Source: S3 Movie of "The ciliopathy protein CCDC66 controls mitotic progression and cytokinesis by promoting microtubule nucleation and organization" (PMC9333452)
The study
CCDC66 is a microtubule-associated protein linked to ciliopathies and already known for its part in forming primary cilia. The authors ask whether it also has a role in dividing human cells, by locating it, depleting it with siRNA and following the cells by live and fixed imaging.

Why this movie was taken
It is the control for the live-imaging depletion experiment. U2OS human osteosarcoma cells stably expressing mCherry-H2B, which labels chromosomes (red), were transfected with a nontargeting siRNA, so CCDC66 is not targeted. Imaging began about 48 h after transfection, on a confocal microscope with a 20× objective at 37°C. There is a single panel. A grey signal is also visible in the frames; the paper does not say what it is, and it may be transmitted light. Frames are 6 min apart; the caption says imaging lasted 16 h, but this file has only 37 frames, so it is probably an excerpt. No clock is visible in the frames supplied. Scale bar 5 µm according to the caption.

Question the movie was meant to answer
In control cells, do any cells enter division during filming, and if so, how do their chromosomes behave, how long does it take, and what becomes of the cells?

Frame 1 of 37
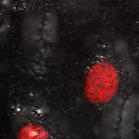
These U2OS cells carry mCherry on histone H2B, a core nucleosome protein, so the marker follows DNA compaction and chromosome movement. In a dividing human cell, condensins and mitotic kinases compact the chromatin, the nuclear envelope breaks down, and spindle microtubules capture the kinetochores and gather the chromosomes into a metaphase plate. The spindle checkpoint delays anaphase until the kinetochores are attached. Separase then cuts cohesin, the sister chromatids part, and cytokinesis splits the cell. In other work on U2OS cells, this usually takes about an hour or less. A microtubule-associated protein such as CCDC66 could act at several of these steps. Because the siRNA here has no target, these cells set the normal timing and outcome against which depletion is judged.

At the start, the fully visible cell is in interphase, or at most about to enter prophase: its H2B fills a smooth, oval nucleus with fine mottling and slightly dimmer patches, possibly nucleoli, and no separate chromosomes. Bright granules in the grey signal, probably vesicles or other organelles, cluster beside the nucleus. A second nucleus, cut off by the field edge, also has a rounded outline; its brighter spot may be denser chromatin or overlying grey signal. H2B alone cannot separate G1, S and G2.

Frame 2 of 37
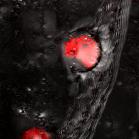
The tracked cell has probably begun mitotic entry, rounding up as its chromatin starts to condense. Its smooth oval nucleus is replaced by a more compact, brighter H2B mass with an uneven, clumpy side, inside a body with a sharp, dark-rimmed circular boundary. In other adherent cells, mitotic kinases loosen adhesions while cortical actomyosin and osmotic pressure round the cell (PMC7423972). Condensin would explain the clumping, but no single chromosomes or plate are resolved, so the stage, and whether the envelope has broken down, are uncertain. The paler half may be the grey signal lying over H2B.

The cut-off neighbour barely shifts, so stage drift does not explain the main nucleus moving about one nuclear width; rounding, with one side letting go, could pull it along. One 6 min interval is probably enough for all this. In companion movies of depleted cells at the same spacing, smooth nuclei also turn into clumped, condensed chromatin between consecutive frames, in one case with a similar jump and rounding, and the granules beside the neighbour here are hardly rearranged. The striated band alongside may be retracting cytoplasm or an adjoining cell. Early apoptosis also rounds cells, so a plate or anaphase is needed to confirm mitosis.

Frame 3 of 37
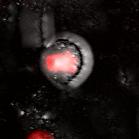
The rounded cell is probably in prometaphase, its spindle drawing the condensed chromosomes toward a plate. The H2B mass has narrowed from a broad, uneven body into a brighter, thick band across the cell, leaving chromatin-poor cytoplasm on both flanks. Captured kinetochores being pulled and pushed toward the spindle equator by motors and microtubule dynamics would do this. The envelope has therefore probably broken down, though no marker shows it. The band is too thick and blurred to call an aligned metaphase plate, and compression and overlapping grey signal make its outline unreliable. Congression within about 6 min would be plausible in U2OS cells.

The cell now has a nearly circular outline and the striated band beside it is gone, which favours retracted cytoplasm, although an adjoining cell could have moved away. The cell shifted much farther than the neighbouring interphase nucleus, so rounding or migration has moved it. The H2B is not fragmented, making apoptosis less likely; anaphase would settle it.

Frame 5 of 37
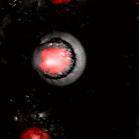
The cell is either just starting anaphase or turning its plate toward us. The H2B band first held for one frame with only a slight tilt, as expected if chromosomes were being kept near the spindle equator while the checkpoint was still active. The chromatin then broadened by nearly half across the band's short axis, into the cytoplasm that had been clear on both flanks, and its free end is now notched between two lobes. If separase has cut cohesin, shortening kinetochore fibres and an elongating spindle would be pulling the sister sets apart like this. A rotated plate would also look broader, and overlying grey signal could hide a central gap, so two clearly separate masses are still needed.

The outline stays round with no furrow, so the cortex has not begun to cleave. The cell and the lower neighbouring nucleus shift by similar amounts, so most of this displacement is drift.

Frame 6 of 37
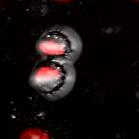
The cell has segregated its chromosomes and is well into cytokinesis, which settles the earlier doubt: frame 5 was most likely early anaphase rather than a rotated plate. Two compact H2B masses of roughly similar size now lie parallel, separated along the old band's short axis, with no chromatin bridge or laggard resolved between them. Sister separation by the spindle explains this geometry, and apoptosis does not.

The round body is now two lobes pinched between the masses, so the cortex has furrowed from no visible indentation within one interval. In other human cells, the midzone and its centralspindlin–Ect2 complex activate RhoA, building a contractile actomyosin ring there; no marker shows that here. The lobes still touch, so the daughters are probably joined by an intercellular bridge, and abscission cannot be judged. The chromatin remains compact, consistent with late anaphase or telophase.

From first rounding to this furrow took about 24 min at the stated interval, brisk for U2OS cells.

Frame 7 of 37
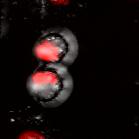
The two daughters are finishing ingression and are probably in telophase. The pinch between the rounded bodies has deepened, and they sit slightly farther apart. The upper daughter moved about as much as the neighbouring nuclei, so its shift is mostly drift, while the lower one moved a little beyond that. A constricting ring and renewed cortical adhesion could both contribute. Grey signal still spans the junction, which fits an intercellular bridge, but abutting cells would look alike and abscission remains untestable.

The H2B masses are less bar-like: the upper one is thicker and rounder, the lower one broader with a curved edge. Falling Cdk1 activity and phosphatases normally let chromatin loosen as the envelope reforms, so this may be early decondensation. A tilting chromatin disc or shifting grey overlap could also widen them. Neither daughter has respread, and no H2B bridge or stray fragment is resolved. Chromatin has changed far less than in the previous interval, so the fast segregation step is over.

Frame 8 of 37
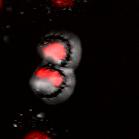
The daughters are still in late cytokinesis and telophase, rounded and pressed together, with no sign yet of interphase spreading. The extra separation I noted in frame 7 did not last: allowing for the drift shared by the neighbouring nuclei, the two bodies are slightly closer and the outer notch is shallower. Dark borders still run between them, so furrow regression is unlikely; settling of two soft, rounded cells could explain this, and they may still share a bridge.

The upper daughter's H2B is now a compact, roughly triangular mass nearer its cell's centre, while the lower one's is a crescent with its hollow side facing away from the sister. Chromosomes drawn toward a single spindle pole often keep this poleward curve in telophase, although grey overlap could hide part of the mass. The lower chromatin did not keep broadening, which weakens my suggestion of early decondensation. No bridge or lagging fragment is resolved.

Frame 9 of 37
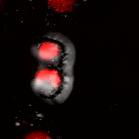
The daughters are probably in late telophase, each starting to gather its chromosomes into one rounded nucleus. The upper H2B mass has changed from a triangle to a smooth oval, and the lower one is a thicker arch, still hollow on the side away from its sister. In other human cells, BAF crosslinks the chromosome surface so that the envelope seals around a single mass, which fits this smoothing, but no envelope marker is present. Neither mass has clearly grown, so nuclear import and decondensation have not visibly expanded them; a tilting chromatin disc or grey overlap could also alter their outlines.

The upper daughter moved sideways more than the neighbouring nuclei, aligning with its sister while the chromatin spacing barely changed. On one flank the outer notch has nearly flattened into a continuous grey rim, perhaps early respreading or an optical halo. The opposite notch and the dark gap between the bodies persist, so furrow regression still seems unlikely, though abscission remains untestable.

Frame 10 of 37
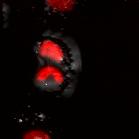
The daughters are probably leaving telophase and beginning to flatten. Grey signal over both rounded bodies has dimmed and the flank rim reaches farther out and is fainter, as expected if cortical tension falls and adhesions re-form, although a focus change would also dim it. The lower body has not widened, so respreading is tentative and uneven.

The upper H2B mass has stretched from an oval into a larger, oblique bean, which could reflect nuclear import and decondensation, flattening, or tilt. With less grey overlap, the lower mass is clearly a horseshoe, open away from its sister, so my frame 9 idea that it was rounding up was premature. Chromosomes gathered around a spindle pole often leave such a hollow, where the centrosome probably sits; no marker shows it.

The chromatin masses are slightly closer, beyond the neighbours' small shift, but a chromatin-free gap persists with no H2B bridge resolved. Midzone disassembly and relaxation of the cell bodies could allow this; abscission remains untestable.

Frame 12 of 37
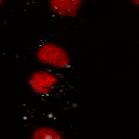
Both daughters are leaving mitosis and rebuilding interphase nuclei. The upper daughter's H2B has spread from a bright bean into a larger, smooth, dimmer teardrop, now nearly as dim as the neighbouring interphase nuclei. Losing the grey overlap explains part of that dimming, but not the growth. Nuclear import and chromatin decondensation probably drive the swelling, helped by cell flattening.

The lower daughter lags. Its horseshoe first became a kidney shape, then a fuller, blocky nucleus that is still brighter, with a slight notch. Granules lie by that hollow side, perhaps organelles gathered near the centrosome. No micronucleus or H2B bridge is resolved.

The rounded bodies and grey rims faded mostly within the first 6 min, which strengthens my tentative respreading reading from frame 10. The lower nucleus moved against the neighbours' drift, reversing the earlier approach, as expected if the daughters are re-adhering and crawling apart. Abscission remains untestable. Entry into early G1 is probable, about 40 min after anaphase onset.

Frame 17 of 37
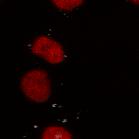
Both daughters are probably in early G1, about 70 min after anaphase onset, and the lower one has caught up. Its nucleus lost the notch and blocky outline within about 6 min, then kept enlarging more slowly into a smooth oval, now larger and dimmer than its sister's. The same H2B spread through a larger, flatter nucleus would dim this way, probably through decondensation, nuclear import and cell flattening. The earlier lag was therefore a delay rather than a failure to rebuild.

The upper nucleus has hardly grown, but folded into a bean with its hollow facing the sister. Cytoskeletal pressure, perhaps near a repositioned centrosome, could indent it. A dimmer patch inside may be a re-forming nucleolus, though it is faint.

The gap between the nuclei has widened, mostly late in the interval, and both shifted opposite to the lower neighbour's sideways movement, so crawling rather than stage drift is likely. No micronucleus or H2B bridge appears; abscission remains unresolved.

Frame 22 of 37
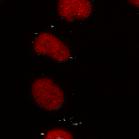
The daughters remain in interphase, probably early G1, and are moving apart as separate crawling cells about 100 min after anaphase onset. The gap between their nuclei nearly doubles, widening steadily at each frame, mainly because the lower nucleus moves away. The neighbour above and granules near the lower daughter also move downward by a similar amount, so some of its travel may be shared drift, but drift cannot change the distance between sisters. The upper daughter stays behind while its surroundings move. Re-formed adhesions and actin-driven protrusion probably supply the traction, but no marker shows them, and any thin intercellular bridge would be invisible.

Nuclear rebuilding has largely plateaued. The lower nucleus stays a smooth oval of similar size and H2B intensity, so the rapid swelling phase is over. The upper one remains smaller and brighter but has lengthened, with one end tapering, which suggests cytoskeletal stretching more than import-driven growth. Its dim patch recurs across this interval, modestly strengthening the nucleolus interpretation.

The neighbour above has moved into view with a notched, bilobed nucleus; without condensed chromosomes, this is interphase deformation rather than division. No micronucleus is resolved beside either daughter.

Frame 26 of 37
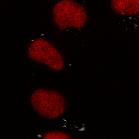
The daughters remain in interphase, probably G1, about 2 h after anaphase onset, and have almost stopped separating. Both nuclei, the neighbour above and the one entering at the upper edge all move downward, while the lower neighbour moves much less. Shared drift or collective crawling could explain this.

Nuclear size and H2B intensity have plateaued, with the upper nucleus still slightly smaller and brighter, while the nuclei keep changing shape. The upper one stays wedge-shaped with a shallower hollow, the lower one became rounder and then slightly dented on its sister-facing side, and the upper neighbour's sharp notch opened into a broad concavity. Cytoskeletal forces on soft nuclei probably do this. The dim patches come and go, which weakens my nucleolus reading. No nucleus shows mitotic condensation, and no micronucleus is resolved.

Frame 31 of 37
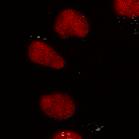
The daughters remain in interphase, probably G1, about 2.6 h after anaphase onset, and behave as two independent crawling cells. The lower daughter's nucleus moves sideways by about a quarter of its long axis, mostly late in the interval, while its sister's hardly shifts overall. The sister distance rises by about a tenth and then falls back part of the way, so the net separation is slight and the cells are wandering rather than steadily parting. The lower neighbour shifts sideways similarly, but the upper nuclei move much less, so local crawling, perhaps coupled through cell contact, fits better than stage drift. The neighbour above also moves closer to the upper daughter, mainly in one step that includes some shared drift.

Nuclear size and H2B intensity hold steady, so rebuilding still looks complete, with the upper nucleus slightly smaller. Its hollow flattens late, leaving a tapered wedge, while the lower nucleus loses its dent and stays oval with one slight corner, probably through changing cytoskeletal load. Bright spots over the lower neighbour look like overlying granules, not condensed chromosomes. No nucleus enters mitosis, and no micronucleus is resolved.

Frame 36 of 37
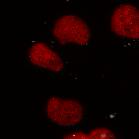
The daughters remain in interphase, probably G1, about 3.1 h after anaphase onset. Both survive and crawl separately, with nuclear size and H2B intensity still steady. The lower nucleus moves sideways and then downward, slightly increasing the sister distance, while nearby grey granules move upward, so stage drift alone cannot explain it. The nucleus entering from above travels farthest, at a fairly even pace, which also fits individual migration.

The lower daughter's sister-facing dent returns and deepens beside a protruding corner, so its smoothing by frame 31 was temporary. Changing actomyosin or microtubule load on a soft nucleus could do this. The upper daughter keeps its wedge, and the neighbour above its concavity.

A second rounded H2B mass appears beside the lower neighbour about halfway through. It may belong to another cell, a binucleate cell or a lobed nucleus; without a preceding plate or anaphase in view, it is not evidence of division. No nucleus shows mitotic condensation, and no micronucleus is resolved beside either daughter.

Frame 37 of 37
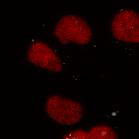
The daughters end the movie as two separate interphase cells, probably in G1, about 3.2 h after anaphase onset. Nuclear size and H2B intensity stay steady. The lower daughter's sister-facing dent mostly flattens within 6 min, so the deepening I noted at frame 36 was a passing deformation, probably from shifting cytoskeletal load. The upper daughter's wedge tapers a little more, and the neighbour's concavity becomes shallower. The nucleus that entered from above keeps moving downward while the others barely shift, which favours individual migration over stage drift. The paired H2B masses below remain joined or overlapping, so their identity is still unresolved.

Overall, this control cell aligned and segregated its chromosomes without a resolved bridge or laggard, furrowed about 24 min after visible rounding at the stated interval, and produced two surviving daughters, each with one nucleus. No second division was seen. One cell cannot set the normal timing, and abscission was never visible.

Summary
In this control U2OS cell, the spindle gathers condensed chromosomes, holds them until anaphase, and parts the sisters while the cortex divides the cytoplasm; each daughter then rebuilds a nucleus. mCherry-H2B shows only the chromatin, so the spindle, checkpoint, envelope and actomyosin ring are inferred from other work.

At the stated 6 min interval, the cell was interphase-like at 0 min, rounded with clumping chromatin by 6 min, and had a chromosome band by 12 min. The band held until 18 min and began to part at about 24 min. By 30 min two compact masses flanked a furrow. The daughters stayed rounded with compact chromatin until about 54 min, when they began to flatten. Their nuclei swelled and H2B dimmed by 66 min, and the slower daughter became a smooth oval soon after. Separation of the nuclei was marked by 126 min. Both daughters remained in interphase, probably G1, to the end at 216 min, crawling and changing nuclear shape.

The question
One cell divides. Its chromosomes align in a band (frames 3–4), begin parting at frame 5, and form two masses by frame 6, with no bridge or laggard resolved. Visible rounding to furrow takes about 24 min, and to nuclear rebuilding about 60 min. Both daughters survive with one nucleus each and no resolved micronucleus (frames 12–37), and their total H2B signals stay within about a tenth of each other, as expected from an even split.

The movie answers behaviour and fate clearly for this cell, but timing only to within a frame or so at each step, and envelope breakdown is unmarked. The abrupt change between frames 1 and 2 does not require a longer gap: cells in the companion depletion movies also condense their chromatin between consecutive frames. Abscission is never visible, small errors could escape this resolution, and one cell cannot set the normal range or show what CCDC66 does.

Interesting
1. The daughters rebuild their nuclei at different speeds: the lower keeps a horseshoe at frame 10 and is still about 15% smaller at frame 12, yet about 15% larger in projection at frame 17. The difference then shrinks to about 4% and returns late, while total H2B stays nearly equal, so it reflects timing and flattening more than DNA content. The lag is fairly certain, its cause is not; unequal import, spreading or tilt could contribute. Three-dimensional imaging of H2B with an import reporter and envelope marker would test it, in many sister pairs.

2. The lower daughter's chromatin is hollow on its poleward side (frames 8–11, clearest in 10–11, when little grey signal lies over it). A centrosome may occupy the hollow, with the chromosomes shaped around it. The hollow is convincing, the centrosome is a guess. Centrin and tubulin markers, with brief microtubule depolymerisation at telophase, would test it.

3. Interphase nuclei dent and recover within minutes: the lower daughter's dent deepens at frame 36 and mostly flattens by frame 37, and the upper neighbour's notch opens. Soft nuclei may be yielding to cytoskeletal load. The shape changes are likely real, though rotation is possible. Imaging actin and lamin A/C, with myosin or microtubule inhibition, would identify the force.

